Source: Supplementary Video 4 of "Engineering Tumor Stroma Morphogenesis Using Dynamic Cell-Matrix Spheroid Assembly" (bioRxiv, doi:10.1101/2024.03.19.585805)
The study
The authors culture colorectal cancer cell lines in ultra-low attachment wells, either alone or with a low concentration of extracellular matrix (ECM) material (decellularized pig small intestine submucosa, Type I Collagen or Matrigel), and compare how the cultures develop.

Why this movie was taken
It is one of a set of live time lapses covering different cell lines and ECM conditions. According to the file name, this one shows MC38 mouse colorectal cancer cells with Matrigel, day 0 to day 3. One well of a round-bottom 96-well plate, a single panel, transmitted light in greyscale, with no fluorescent marker. About 2,500 cells were seeded per well, mixed with dilute Matrigel (exact concentration for this movie not stated; the study's range is 8-125 µg/mL). 10x objective, 37°C, 5% CO2. Imaging began within 5 min of plating, one image every 15 min, with pauses for feeding. No clock or scale bar is visible in the first and last frames; 192 frames at 15 min would be about 48 h, so the exact time span is unsure.

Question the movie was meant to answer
How do the positions and arrangement of MC38 cells change over the first days of culture when Matrigel is added?

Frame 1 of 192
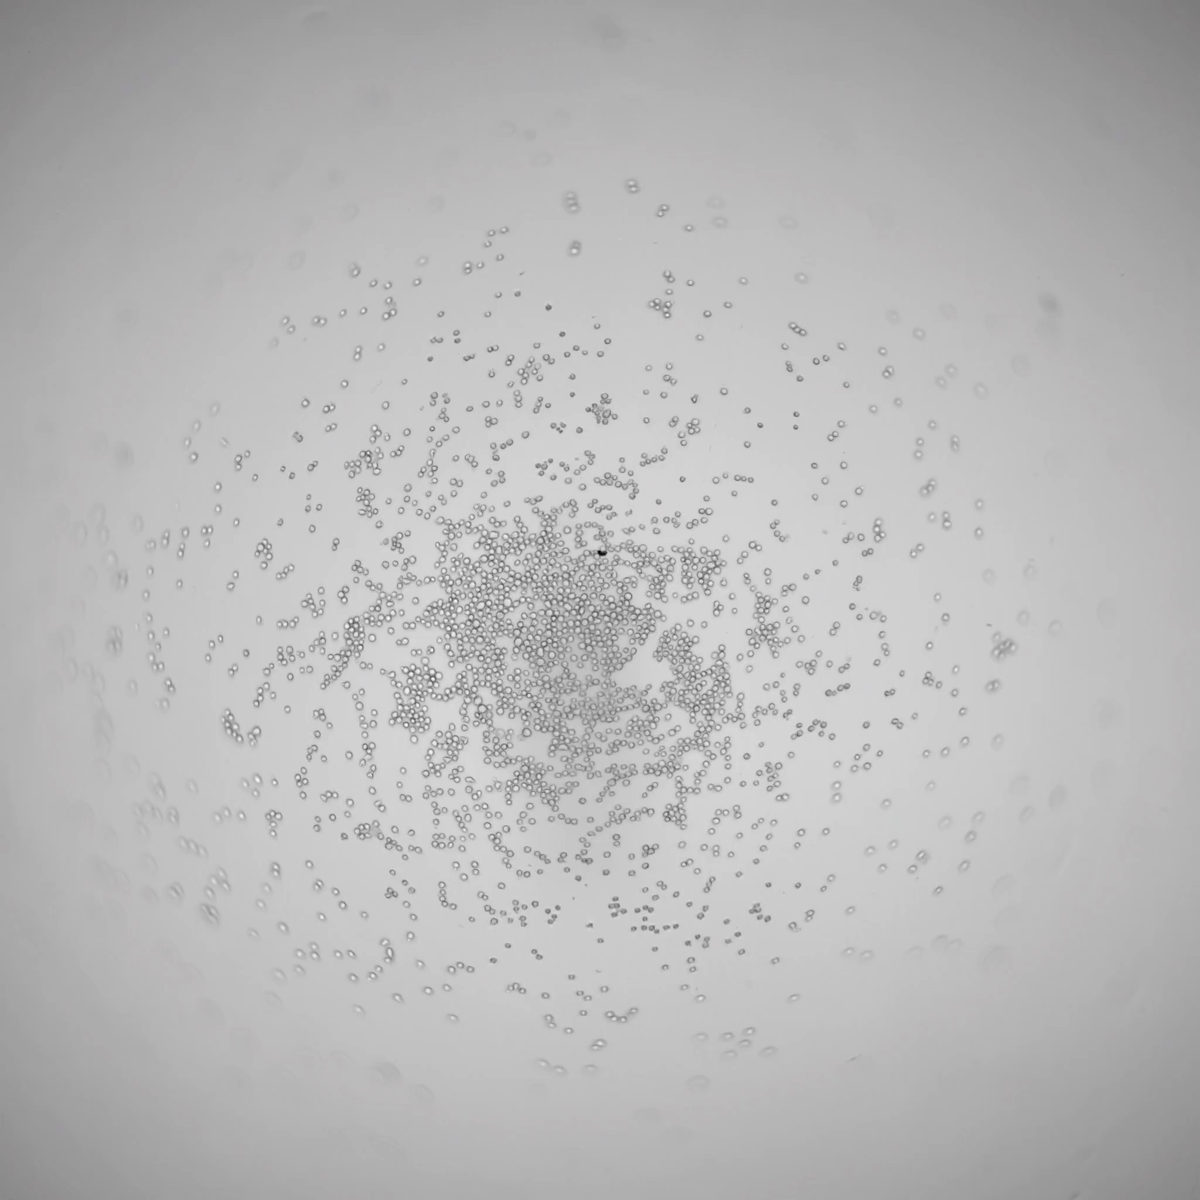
MC38 mouse colorectal cancer cells have just been dispersed into a round-bottomed well whose ultra-low attachment surface gives their integrins almost nothing to grip. In such wells, cells usually gather by gravity and hold together through cell-cell adhesion, cadherins in many lines, after which actomyosin tension can compact the group. Matrigel adds a second partner: its laminin, collagen IV and entactin can bind integrins, so dilute matrix could bridge neighbouring cells, give them something to pull on, and supply survival signals. The experiment asks whether, and how, these cells move from scattered individuals into an organised aggregate.

At this moment the cells are still a settled suspension. Nearly all are round and separately outlined, with no visible spreading or protrusions, as expected of cells recently detached from a dish. They are most crowded near the well bottom and thin out up the curved wall, where the outermost cells lie above the focal plane; sedimentation probably explains this gradient better than migration, minutes after plating. Pairs, short chains and loose patches touch, but distinct borders and open gaps show no compaction, so contact here need not mean adhesion. The diluted matrix itself cannot be identified without a label.

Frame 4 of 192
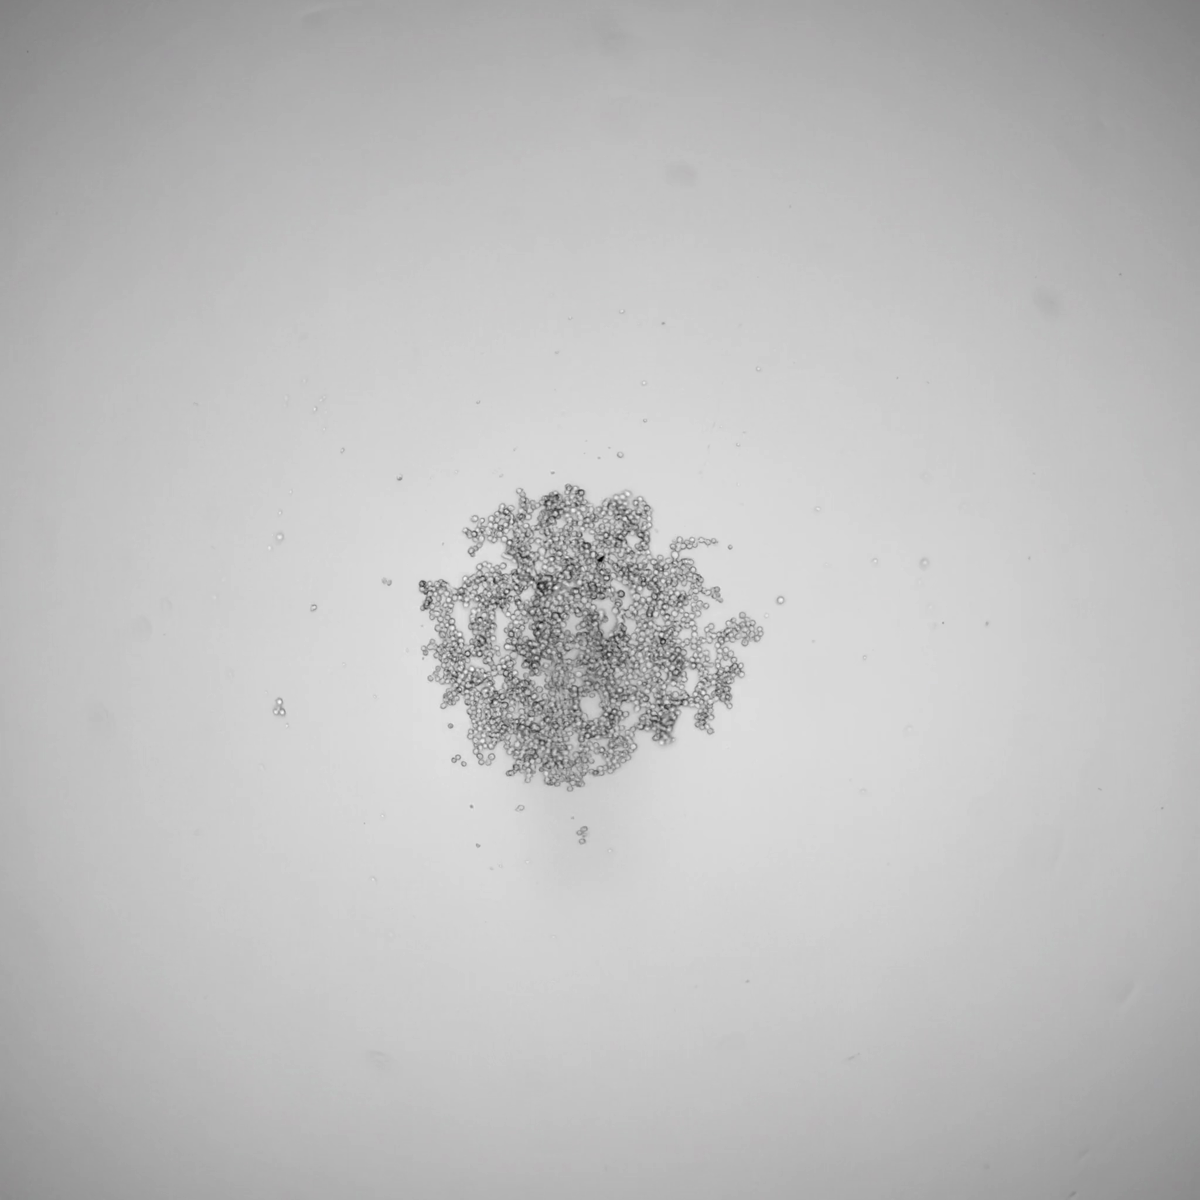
The MC38 cells have gone from a settled suspension to a loose, cohesive network in about 45 minutes, in two phases. First, cells from the curved wall collected at the well bottom, forming an almost continuous sheet of round cells within one interval. They covered many cell diameters in that time, far faster than tumour cells usually crawl, which supports sliding under gravity on the non-adhesive surface.

Few cells were still arriving when the second phase began. The sheet opened into gaps bordered by strands and darker clumps where cells overlap, while its outer edge drew in only slightly. Passive settling would tend to fill such gaps, so neighbours are probably sticking and pulling together locally through cortical actomyosin. Cadherins, integrins bound to Matrigel fragments, or both could provide the grip; this movie alone cannot separate them. Most cells remain round and individually outlined, so adhesion appears to have begun without tissue-like compaction.

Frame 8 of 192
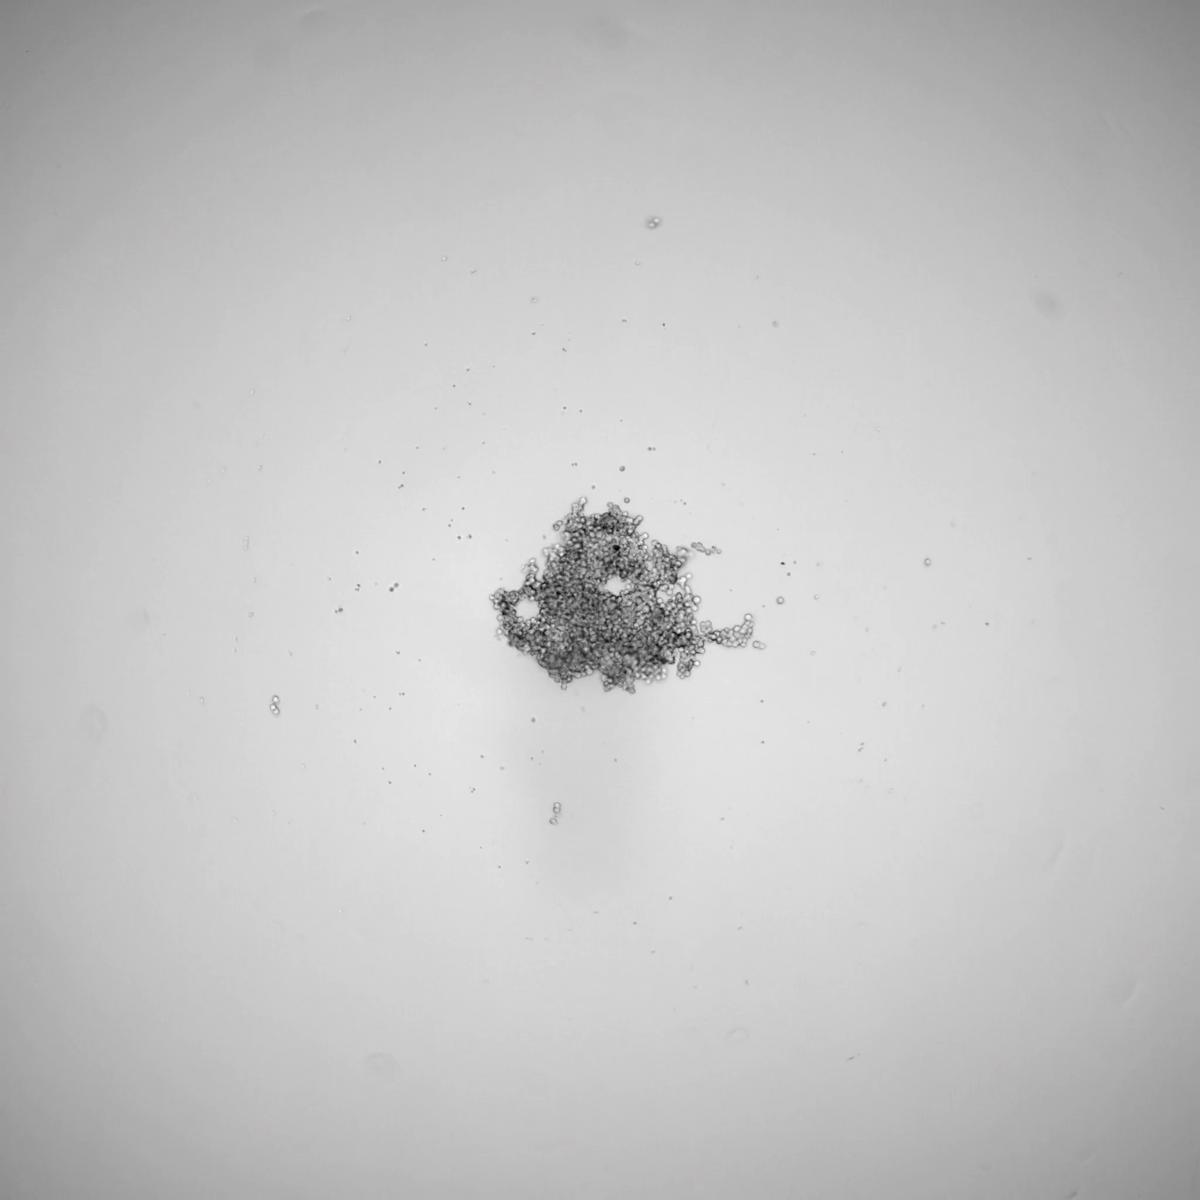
The MC38 network is contracting as one connected body: over this hour its footprint falls by more than half, at a fairly steady pace. Strands merge into a dense core where cells now overlap in several layers, too fast for growth or division to matter.

Neighbouring stragglers help identify the force. A short chain that had been joined to the rim came loose and was left behind, and isolated cells outside hardly approach, so gravity or directed crawling is unlikely to be driving the inward movement. Cells move in mainly where they are physically linked, supporting adhesion plus actomyosin pulling. Contraction is uneven: one side advances strongly while a thin arm opposite keeps its tip in place, probably because its links transmit little force.

Two remaining openings have become rounder, consistent with tension in the surrounding cells. Rim cells remain round and distinct, so this is crowding and stacking rather than tight compaction. Whether Matrigel-bound integrins or cadherins carry the load remains unresolved.

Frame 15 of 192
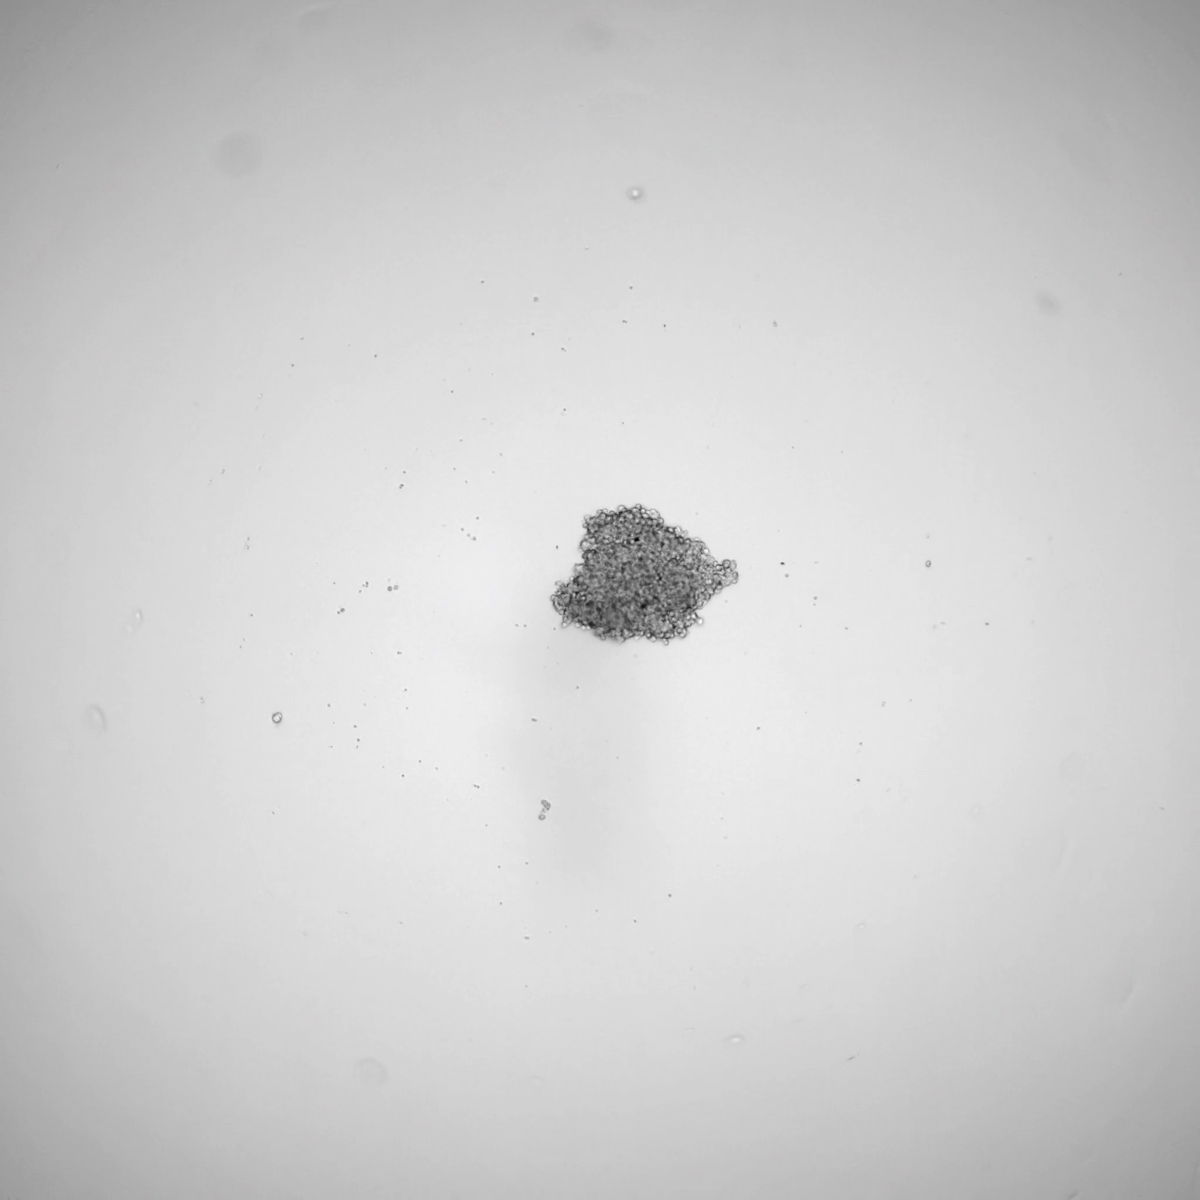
The MC38 network has closed its openings and become one continuous mass, and contraction is slowing: the footprint falls by about 40%, most of it in the first hour, leaving a blunter outline. Neither hole shrank as a ring. Both distorted into slits, then became notches open to the edge as bordering strands shifted or gave way, and the flanks merged. Weak links probably yield under the pull while new contacts form, so cells exchange neighbours as the mass draws in.

The loose chain balled up before disappearing as a separate body; it probably joined the side arm, which swung toward it and thickened into a shoulder. A chain rounding up on its own suggests that small adherent groups generate tension locally. A small group farther away stays largely in place, again arguing against long-range attraction.

Slowing is expected as gaps vanish and cells resist further crowding. Rim cells remain round and scalloped, so this is cohesion without smooth, tissue-like compaction.

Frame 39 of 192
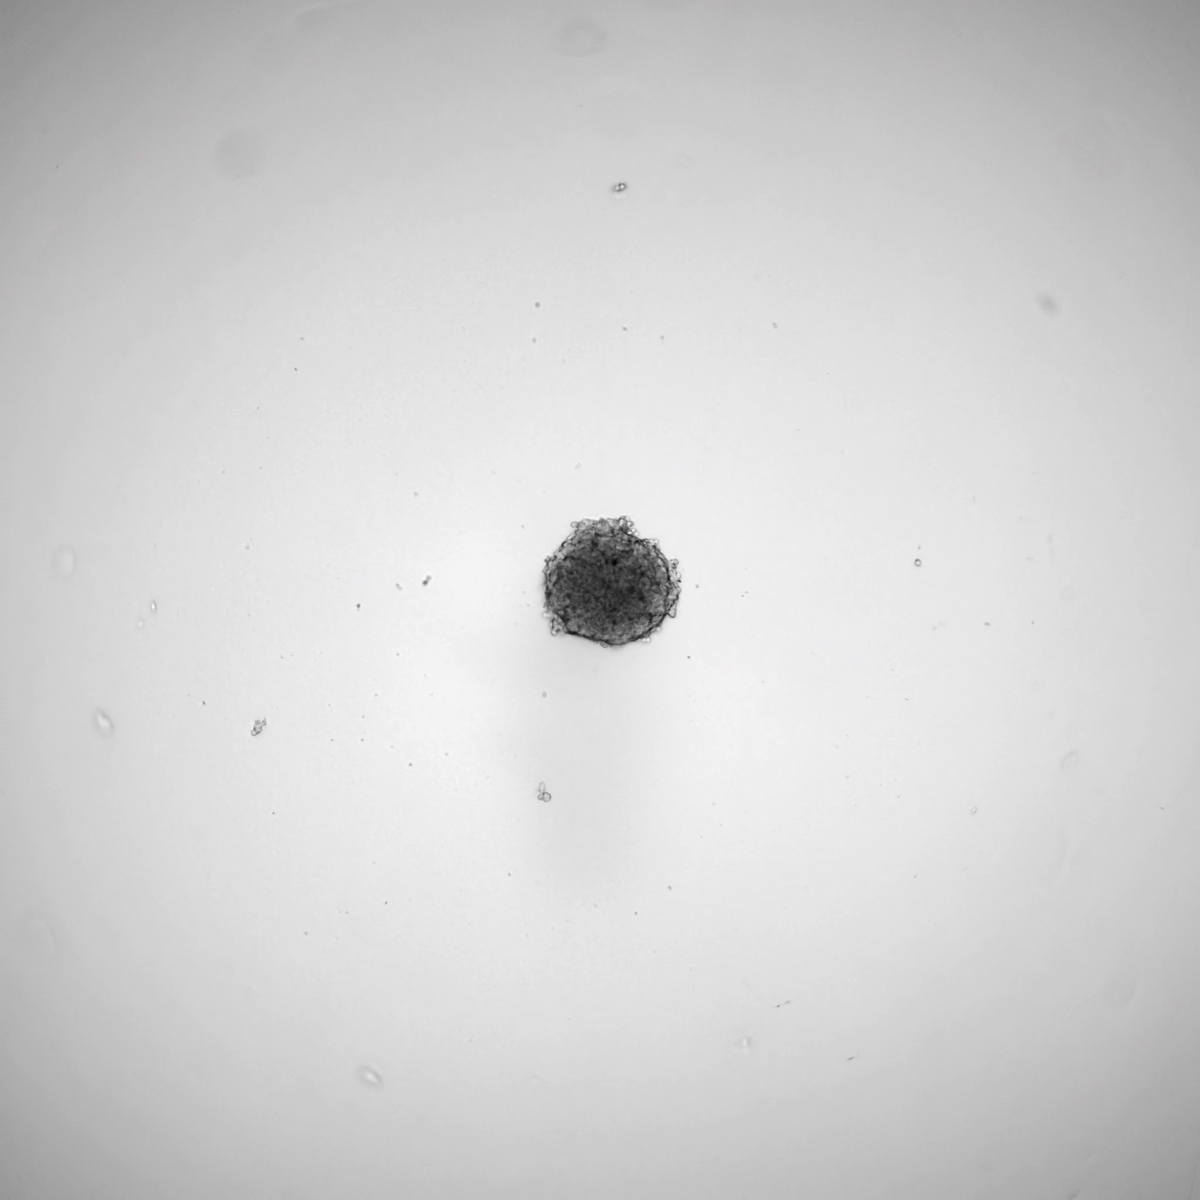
The MC38 mass is now rounding up into a compact spheroid, so the tissue-like compaction missing earlier has begun. Over about six hours its footprint falls by just under a fifth, all of it in the first three hours. The side arms shorten first, briefly leaving blunt lobes separated by notches. The notches then fill and the outline becomes nearly circular, as expected when cohesive cells rearrange under an effective surface tension set by adhesion and cortical actomyosin.

Later the width barely changes, but the core darkens and its cell borders fade. Cells are probably packing more tightly, stacking into a thicker body, or both. A sharper, smoother boundary forms, with some edge cells apparently drawn out along it, while small clumps of round cells protrude beyond. These may be less firmly bound cells being left outside, or early outward movement; later frames should distinguish them.

The distant small group stays separate, supporting contact-dependent assembly. Adhesion could involve cadherins, Matrigel-bound integrins or both.

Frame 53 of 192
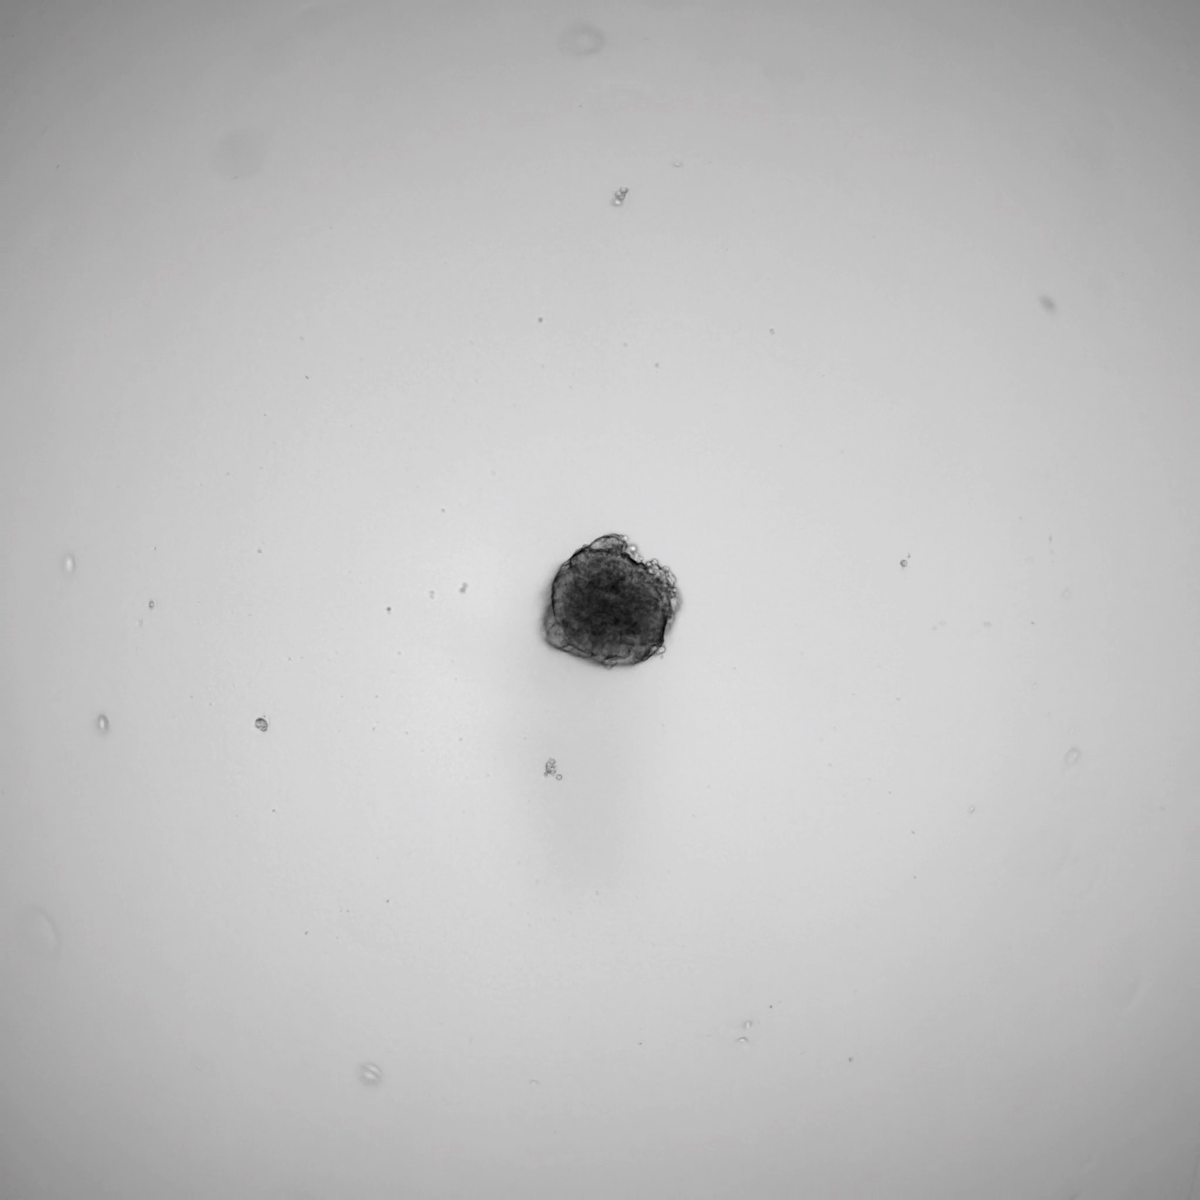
The MC38 spheroid is now reorganising its surface rather than shrinking: over about 3.5 hours its footprint stays nearly constant while much of the rim smooths. Many of the round clumps that projected beyond the edge give way to flatter cells and long, shallow arcs, so most were probably drawn into the surface layer; this argues against early outward migration. Stronger cell-cell or cell-matrix adhesion, with cortical tension along the outer cells, could produce such a change. Cell borders in the core also fade, consistent with tighter packing, although dimmer illumination exaggerates the darkening.

Integration is uneven. A notch forms within the first half hour and persists, lined by round, loosely attached cells, while smooth, translucent shoulders bulge elsewhere. The surface therefore isn't relaxing steadily to a perfect sphere; local adhesion or tension probably differs, and slight rolling could also expose new contours.

In the nearby separate group, one small round body comes loose after about two hours and stays beside the others; division or a fragment of a dying cell could explain it. The remaining cells ball up and become lobed by turns, showing loose cohesion. The group still has not joined the spheroid.

